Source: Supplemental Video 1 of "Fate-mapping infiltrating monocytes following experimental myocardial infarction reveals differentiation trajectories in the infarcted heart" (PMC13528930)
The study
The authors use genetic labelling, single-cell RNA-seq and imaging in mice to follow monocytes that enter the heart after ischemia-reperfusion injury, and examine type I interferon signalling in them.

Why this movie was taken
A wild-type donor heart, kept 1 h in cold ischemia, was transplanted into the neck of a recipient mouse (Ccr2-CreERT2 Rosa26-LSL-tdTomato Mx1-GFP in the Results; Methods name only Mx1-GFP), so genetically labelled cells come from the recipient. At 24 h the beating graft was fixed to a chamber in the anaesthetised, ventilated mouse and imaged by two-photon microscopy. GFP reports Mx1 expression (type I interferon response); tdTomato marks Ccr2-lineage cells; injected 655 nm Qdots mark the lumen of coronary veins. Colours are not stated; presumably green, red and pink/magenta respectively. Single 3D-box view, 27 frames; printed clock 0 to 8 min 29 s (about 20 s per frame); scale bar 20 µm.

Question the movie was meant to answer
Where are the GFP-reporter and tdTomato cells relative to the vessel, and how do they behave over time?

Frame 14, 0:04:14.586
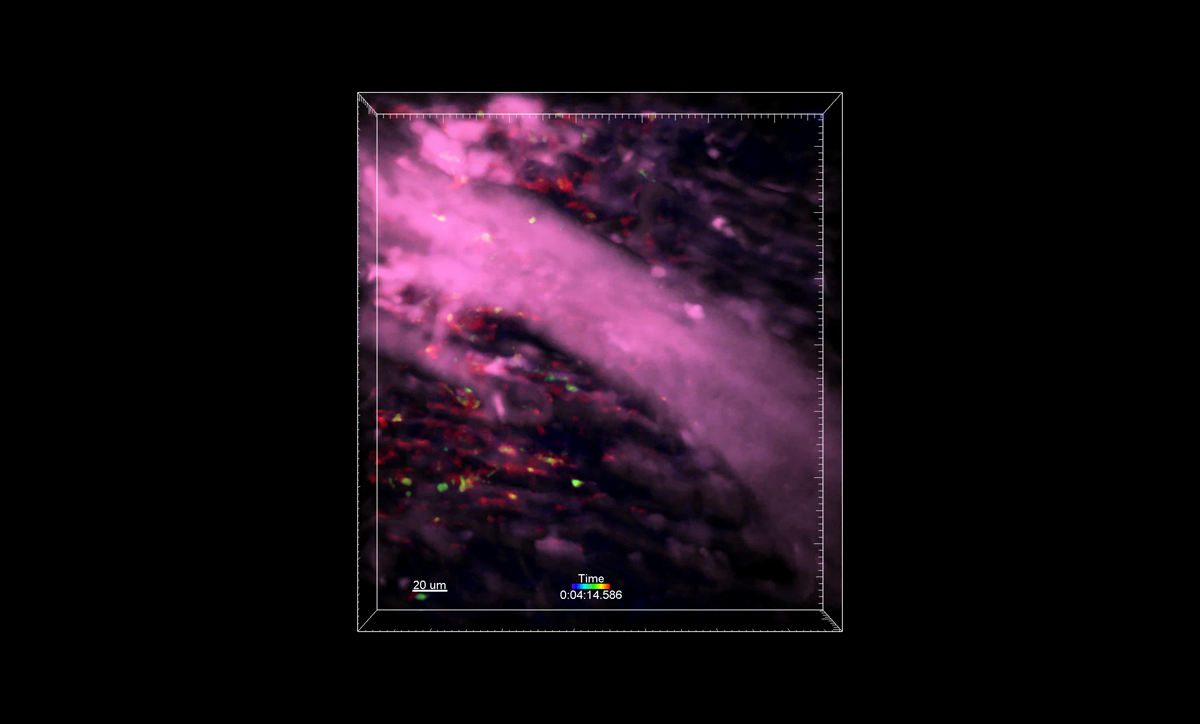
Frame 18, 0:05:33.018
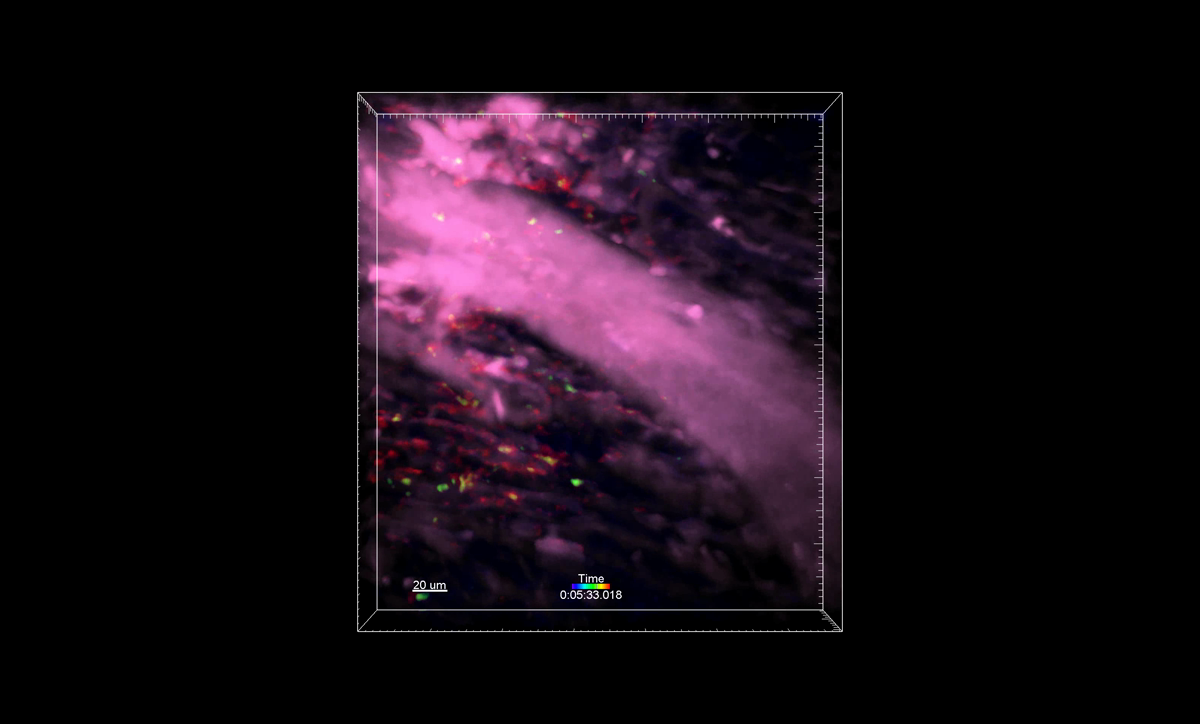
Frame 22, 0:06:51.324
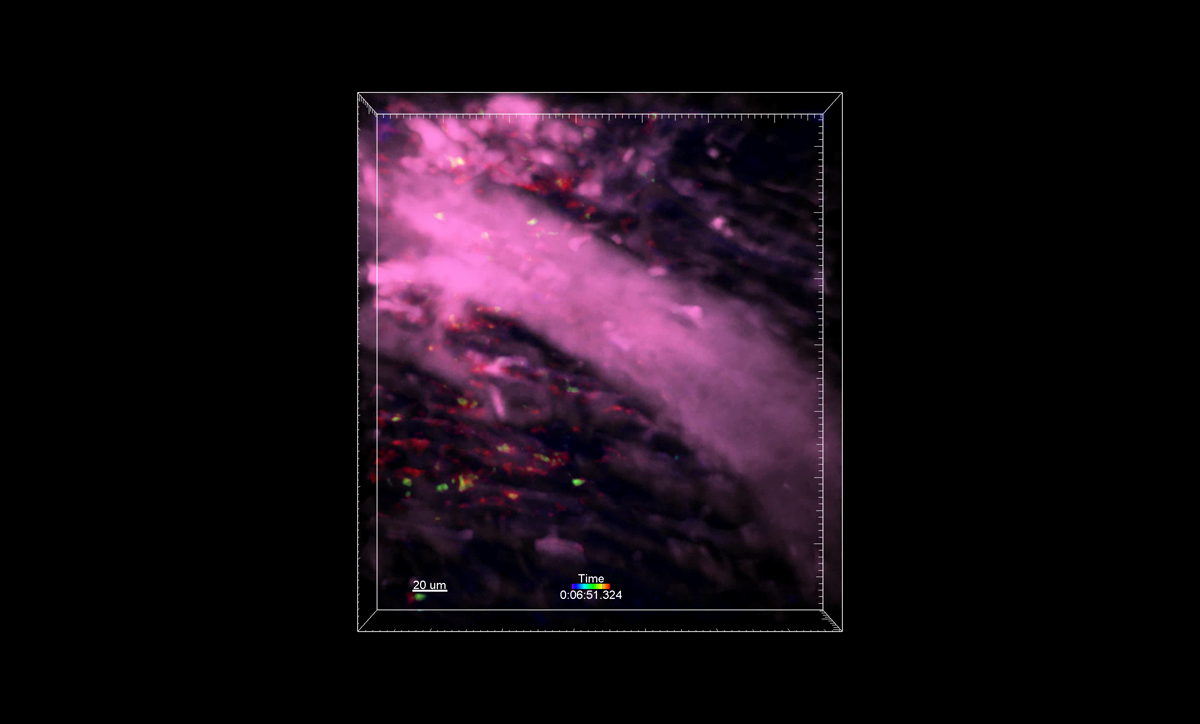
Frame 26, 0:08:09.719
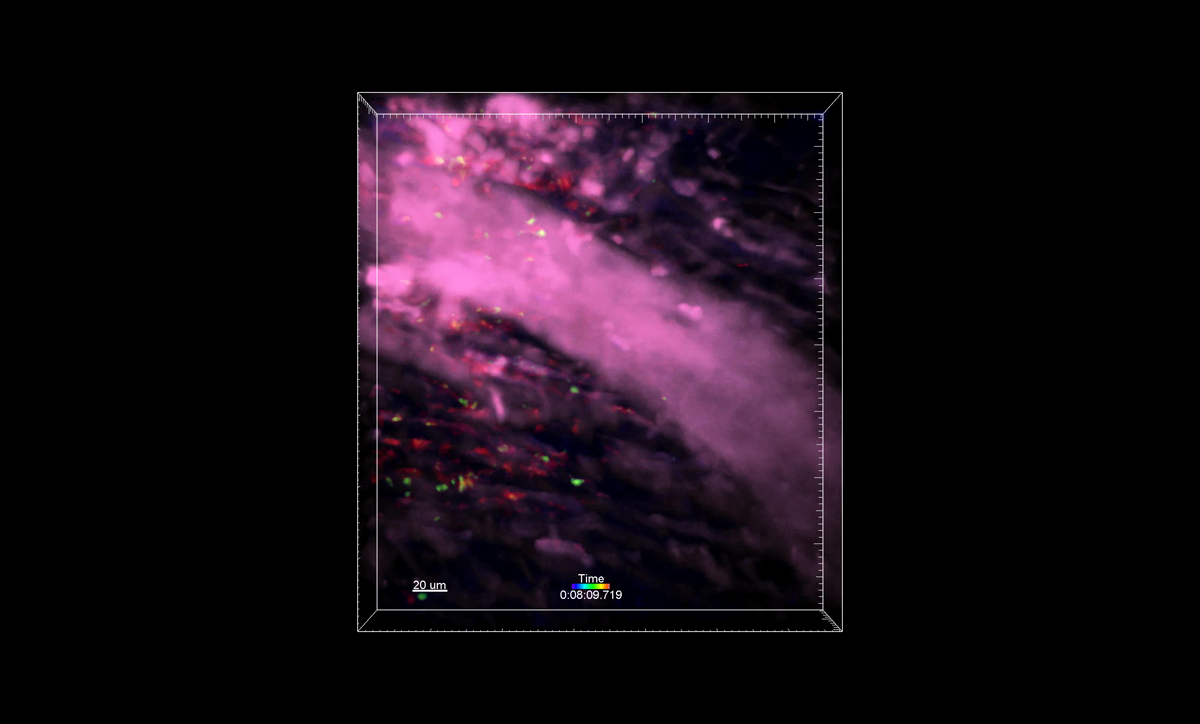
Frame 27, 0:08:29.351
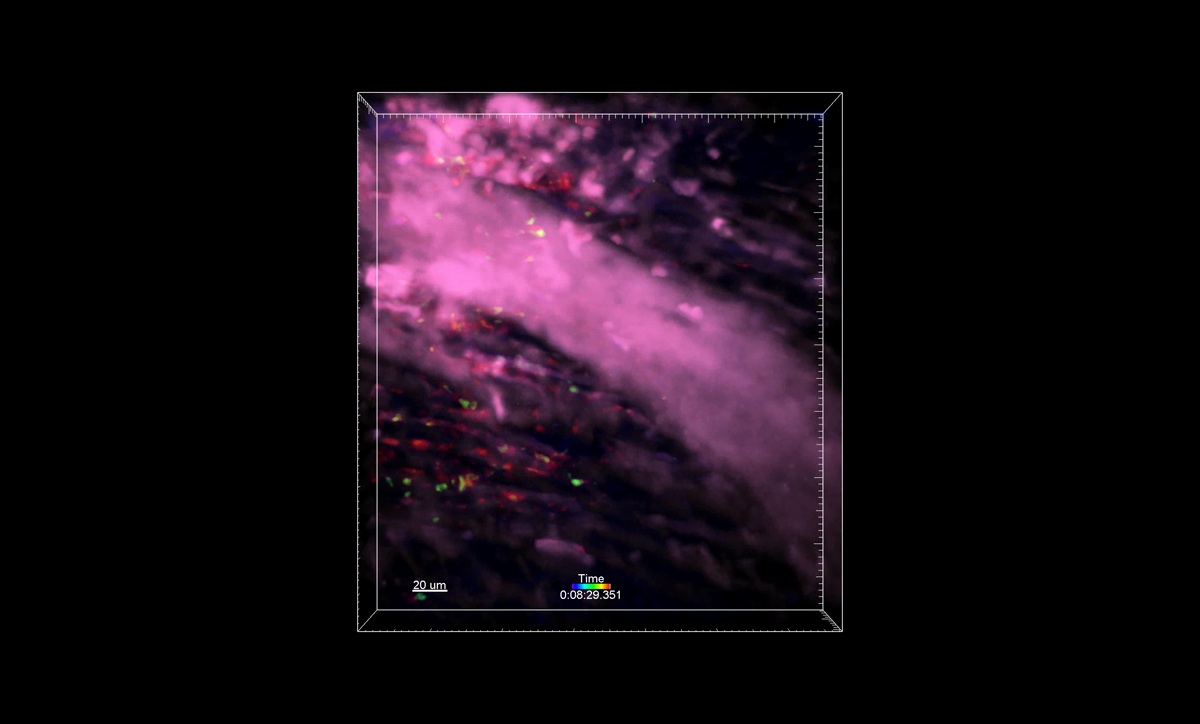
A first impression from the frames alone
One Mx1-GFP signal thins to a streak, shifts toward an arrested reporter-positive cell and is replaced by a compact body beside it. Frames show the GFP spot brighten (frame 18), flatten (19-20), break up (22-23) and give way to a compact body about 9 µm from its neighbour (24). The neighbour stays put, so the whole field is not sliding. Arrested leukocytes can crawl slowly on integrins. Inference: an interferon-responding cell may have crawled to a favoured site on the wall and stopped next to another such cell. A slanted cell or two cells seen at changing depth would look the same, and weak GFP already marked the end point at frame 16.

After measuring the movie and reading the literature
A green spot slides toward an arrested cell
In one event, a green interferon-reporter signal over a heart vein slides about 13 µm in two minutes and ends as a bright spot near a stationary reporter cell, but the movie cannot separate a slowly crawling cell from different cells coming into view as depth changes.

The test that would decide this, following the signal through the z slices, cannot be run: the file is a projected rendering, and there is one event and no second movie.

What is seen. A green (Mx1-GFP) signal over the coronary vein brightens in frame 18, thins to a strip in 20-22, and a compact body stands about 8 µm from a stationary reporter cell in frame 24. In-plane drift is at most 0.6 px, and this is the only one of 25 linked tracks to move more than 8 px. The securely tracked shift is about 6 µm; with frames 23-24 joined on, about 13 µm in 137 s, or roughly 6 µm/min. So the first reader's description holds.

Whether one cell moved is open. In my first pass I held that the end-point body had been present throughout. A closer peak-by-peak measurement speaks against that: the weak speck seen at the site in 7 of 7 frames 16-22 drifts away to x 535, while the new peak in frame 23 appears at 544, on the moving signal's path and with its low red content. This favours a continuous body. Three things count against it. Another faint peak was already at 542 in frames 21-22. The moving signal is small and dim on arrival, yet the final body grows to 3.5 times its peak. And the field changes content throughout: all three channels decorrelate without sliding, and only 12 of 47 green spots are visible nearly throughout. Slow depth change could therefore bring one body in as another leaves. But that is not proved either, since nearby structures share only slow trends with the signal and the vein edge gives no consistent depth measure.

I give a real crawl about 45%, separate bodies at changing depth 35%, one slanted cell 15% and a scan artefact 5%. Cell identity, wall contact, a favoured site and integrin use are untested.

The paper's text and legend report adhered Mx1-GFP-positive cells in these veins; the passages read give no motion. Figure 10, which shows the experiment, was not available, and the supplement has nothing on it. Neutrophil crawling and congregation in coronary veins is already described for this preparation, heart leukocytes are quoted at 7-10 µm/min, and second-wave neutrophils adhere near first-wave ones in vitro. If real, this is one example of familiar leukocyte behaviour in an interferon-reporter cell.

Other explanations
1. Separate bodies fading in and out as imaged depth or tissue shape changes, about 35%. For: high-pass correlation falls from 0.95-0.96 (lag 1) to 0.66-0.70 (lag 20) in all three channels without sideways slide; only 12 of 47 green spots are visible in at least 24 of 26 frames, 7 end over 3 times brighter and 16 over 3 times dimmer; several bodies are present at the end point before arrival. Against: nearby structures share only slow trends with the end-point signal (level correlation 0.80-0.92 for dye structures and other green spots; frame-to-frame -0.08 to 0.5); vein-edge shifts are mixed in direction and give no clean depth measure; fading in place does not explain the ordered shift, the only one of its size in 25 tracks.
2. One slanted or elongated cell whose in-stack part slides along its axis as depth changes, about 15%. For: streak and final body lie on one line (y 231-233) and the final body has a horizontal tail in 26-27. Against: clear dark gap between moving signal and end-point speck in 16-20.
3. Scan-line or heartbeat artefact, about 5%. For: streak is within 1-2 degrees of horizontal and about 3 px tall. Against: it persists across several stacks about 20 s apart; only 8 of 78 elongated detections are within 5 degrees of horizontal.
Lateral drift excluded.

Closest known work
PMC6901937 (passages opened), nearest: review of the heterotopic heart-graft two-photon model with Qdots; intraluminal crawling and congregation of neutrophils in larger coronary veins, Mac-1/ICAM-1 implicated; monocytes recruited, congregation not identified. Same preparation and vessel; different cell, no interferon reporter.
PMC7010807 (passages opened): heart leukocyte crawling, extravasation and migration about 7-10 µm/min; same preparation described; no Mx1 reporter.
PMC5742122 (passages opened): monocyte patrolling 9-17 µm/min in kidney and dermal microvessels; recommends longer recordings and warns of motion artefacts.
PMC10407253 (passages opened): in an endothelial flow assay, second-wave neutrophils adhere near first-wave ones. Similar to stopping near an arrested cell, but neutrophils in vitro.
Left as new, if real: one Mx1-GFP-bearing cell doing this in a coronary vein. One search for Mx1-GFP intravital imaging found no match.

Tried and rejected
My own first reading, that the bright end-point body was already there in frames 16-22, is withdrawn: the speck seen then drifts to 535 by frame 23 while a separate peak appears at 544. Lateral drift: rejected. Scan artefact: unlikely. Frame-by-frame coupling of the end-point signal to nearby dye structures, as proof of depth change: not found. Vein-edge position as depth gauge: inconclusive. Red channel as cell identity: inconclusive, since lumen red is already about 200-230 of 255 and a red patch overlaps the end point.

